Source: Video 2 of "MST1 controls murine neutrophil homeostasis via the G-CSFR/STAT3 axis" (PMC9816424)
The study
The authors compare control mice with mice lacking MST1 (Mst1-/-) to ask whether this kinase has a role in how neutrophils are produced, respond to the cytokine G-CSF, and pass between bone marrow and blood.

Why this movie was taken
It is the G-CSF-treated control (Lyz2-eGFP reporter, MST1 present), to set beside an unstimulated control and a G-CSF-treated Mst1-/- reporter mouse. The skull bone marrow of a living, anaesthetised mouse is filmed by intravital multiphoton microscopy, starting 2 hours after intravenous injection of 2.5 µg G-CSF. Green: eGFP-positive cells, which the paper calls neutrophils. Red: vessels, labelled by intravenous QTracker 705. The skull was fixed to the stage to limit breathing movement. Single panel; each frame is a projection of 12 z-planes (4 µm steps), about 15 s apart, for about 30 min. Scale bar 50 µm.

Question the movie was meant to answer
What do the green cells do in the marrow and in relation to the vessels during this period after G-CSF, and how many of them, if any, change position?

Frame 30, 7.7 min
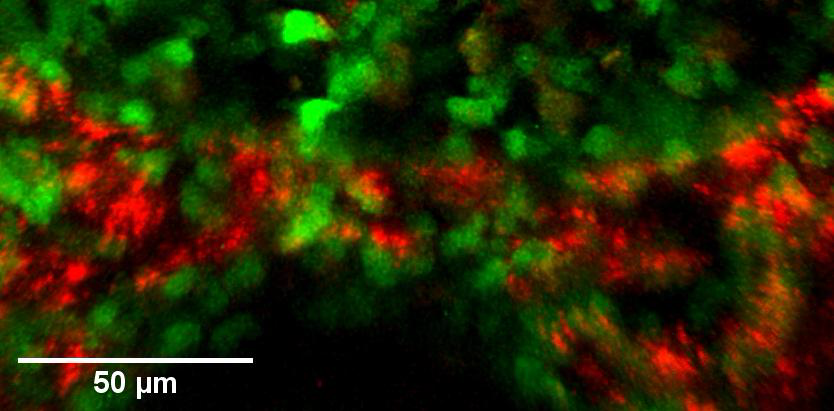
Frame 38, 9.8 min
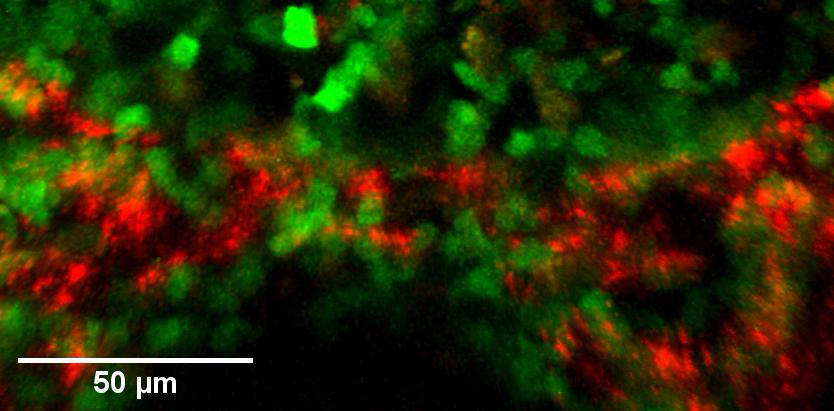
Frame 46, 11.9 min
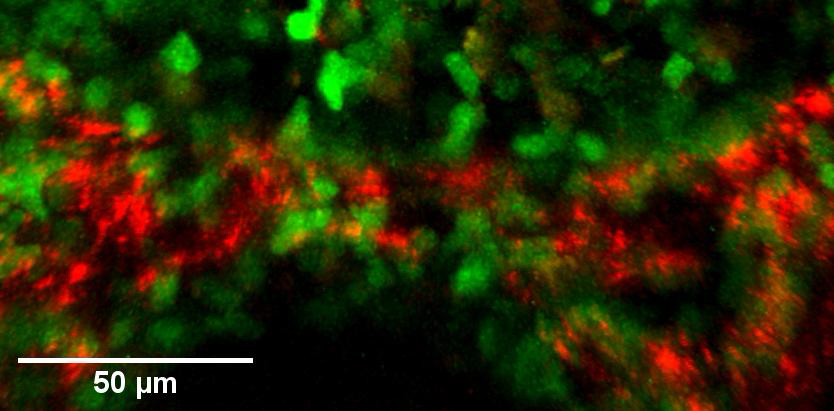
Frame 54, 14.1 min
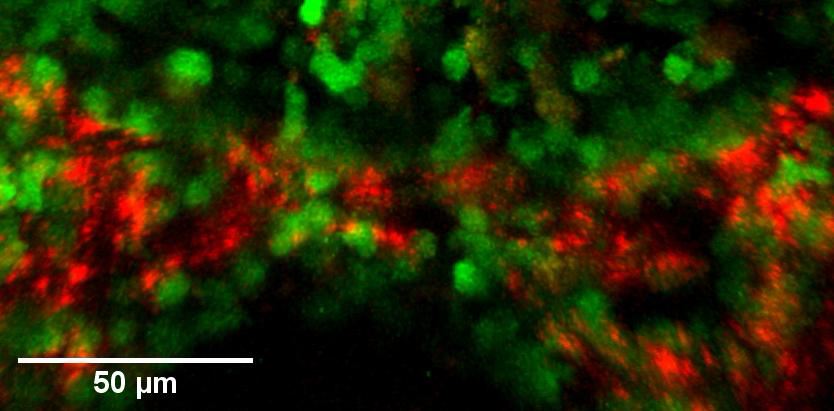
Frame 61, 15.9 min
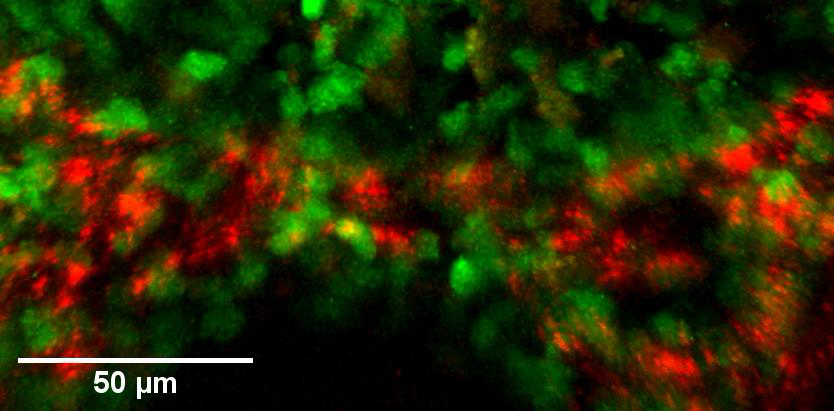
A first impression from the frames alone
Neutrophils repeatedly use the same oblique path between vessel edge and parenchyma. The notes treat these as separate contacts, but across the movie they fall on nearly the same line. An eGFP body or bridge lies obliquely from the vessel edge toward the parenchyma at 6.6-8.5, 12.7, 17.8, 25.5 and 28.1-28.9 min, with similar slope and position, although the cells making it merge, part and change shape in between. Cells choosing random directions should not keep rebuilding one axis. A stromal process, matrix fibre, poorly labelled capillary or narrow gap between unlabelled cells could act as a fixed track (inference). Cells move both toward and away from the vessel on it, so it may be a two-way passage and not an exit route.

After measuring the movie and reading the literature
Marrow neutrophils re-bridge one slanted strip beside vessel
In one mouse after G-CSF, neutrophils rebuilt a slanted bridge beside a marrow vessel at four of five claimed times, but other places in the same marrow are re-bridged as often, so a special path is not shown.

Three tests that a fixed path needs came out against it, and two could not be run. Over intervals longer than five minutes the local orientation is no more constant than in ordinary busy marrow (58th and 66th percentiles), although the same measure detects persistent structure in the other movies. Local motion does not favour the axis. If a gap between obstacles guided the cells, strips with dark flanks should be re-bridged more often; they are not (13 of 20 against 14 of 21). Depth and stromal or matrix labels are absent.

What remains is a visible and repeated contact pattern. Neutrophils form slanted links from the upper vessel edge to a site beside a stationary brown body. Following the brightest path, the link is made at 4 of the 5 claimed times, and strongly at 3 of 5. The 12.7 minute event is only a thin tail approaching a neighbour. Slopes are similar but spread over tens of degrees, and each link is usually two or more touching cells. Drift is at most about 1.4 µm.

The reader's argument was that cells moving in random directions would not rebuild one axis. But the upper and vessel-edge ends are almost always green while the middle is not, so any link between them has about this slope. Re-bridging is common here: 27 of 41 pairs of persistently green positions are joined at least twice at one threshold and 16 of 41 at a stricter one. By that straight-line measure the pair reaching the vessel edge is joined once; a pair ending some 6 µm short of it is joined four or two times.

Some evidence favours the site. Strict ridge tests rank it first in the field, and dark regions about 20 µm and 8-13 µm across border it, with cells curving around their edges. The larger is megakaryocyte-sized, but its identity is untested. The site is bright and was chosen after viewing, and looser thresholds do not single it out. No red follows it, which argues against a perfused capillary.

Two-way use rests on one outward move of about 8 µm and one inward separation seen by eye; no full transits were counted.

The paper reports only ratios of migrating and intravasating cells. Neutrophils following channel-like paths of least resistance is known. What is new is one example in one mouse, with its cause unknown. Repeated contact in a crowded patch is the best reading.

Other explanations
1. Gap between unlabelled obstacles (about 27%). For: dark regions about 19-21 µm (lower right; the size of a megakaryocyte) and 8-13 µm (upper left) border a strip roughly 8-10 µm wide; cells curve round their edges; relative flank darkness ranks 2-3 of 41 pairs. Against: the direct test failed. Dark-flanked pairs re-bridge in 13 of 20 and other pairs in 14 of 21 (Spearman 0.00, p 1.0); in absolute brightness the local flanks rank 36-39 of 41, i.e. not dark. Dark regions may be simply out-of-focus or empty of eGFP cells.
2. Stromal process, matrix fibre or capillary as a fixed track (about 8%). For: recurrence over about 23 min. Against: red along the strip is 3.7-3.9 against a parenchymal median of 5.4, arguing against a perfused labelled capillary; slopes vary; no flow axis. Stroma and collagen not imaged.
3. Overlap of cells at different depths in the projection as the whole cause (about 9%; likely for some links). Against: stretching and parting at contacts. Cannot be run without z-planes.
4. Drift, splice or display artefact (about 1%). Against: checks.
Two-way passage: not shown; one outward move and one inward separation only.

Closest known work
Nearest: PMC9038224 (opened; review): neutrophils follow paths of least resistance, including channel-like geometries between tissue structures or stromal cells, yet do not follow predetermined tissue paths. Same principle. Left as new: only one example of a strip in mouse marrow re-bridged over about 23 min.
PMC12140350 (opened): pioneer neutrophils open a deformable interface and trailing cells pass faster; in vitro, deformations matched to zebrafish.
PMC5527048 (opened): megakaryocytes 20-22 µm wide, mostly touching vessels; size argument only, no neutrophil route in passages read.
PMC8202015 (opened): LysM-GFP neutrophils in skull marrow; most wild-type cells oscillate in place, CXCL1 or AMD3100 raises motility; no recurrent path in passages read.
PMC3625565 (opened): marrow LysM granulocytes by two-photon; no path result in passages read.
PMC12307229, PMC12889812 (not opened; abstracts): leukocytes use pores or dilate a path.
No paper on a recurrent neutrophil passage beside marrow sinusoids found in 10 open-literature searches.

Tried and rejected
Orientation recurrence against a grid: ordinary. Flow axis: absent. Dark flanks as predictor of re-bridging: no relation, so my earlier preferred obstacle-gap reading was demoted. Perfused capillary: no red on the strip. A first node-pair test missed the local pair and was rerun. Strict ridge surveys favour the site, loose ones do not. Not runnable: z-depth, stromal or collagen labels.

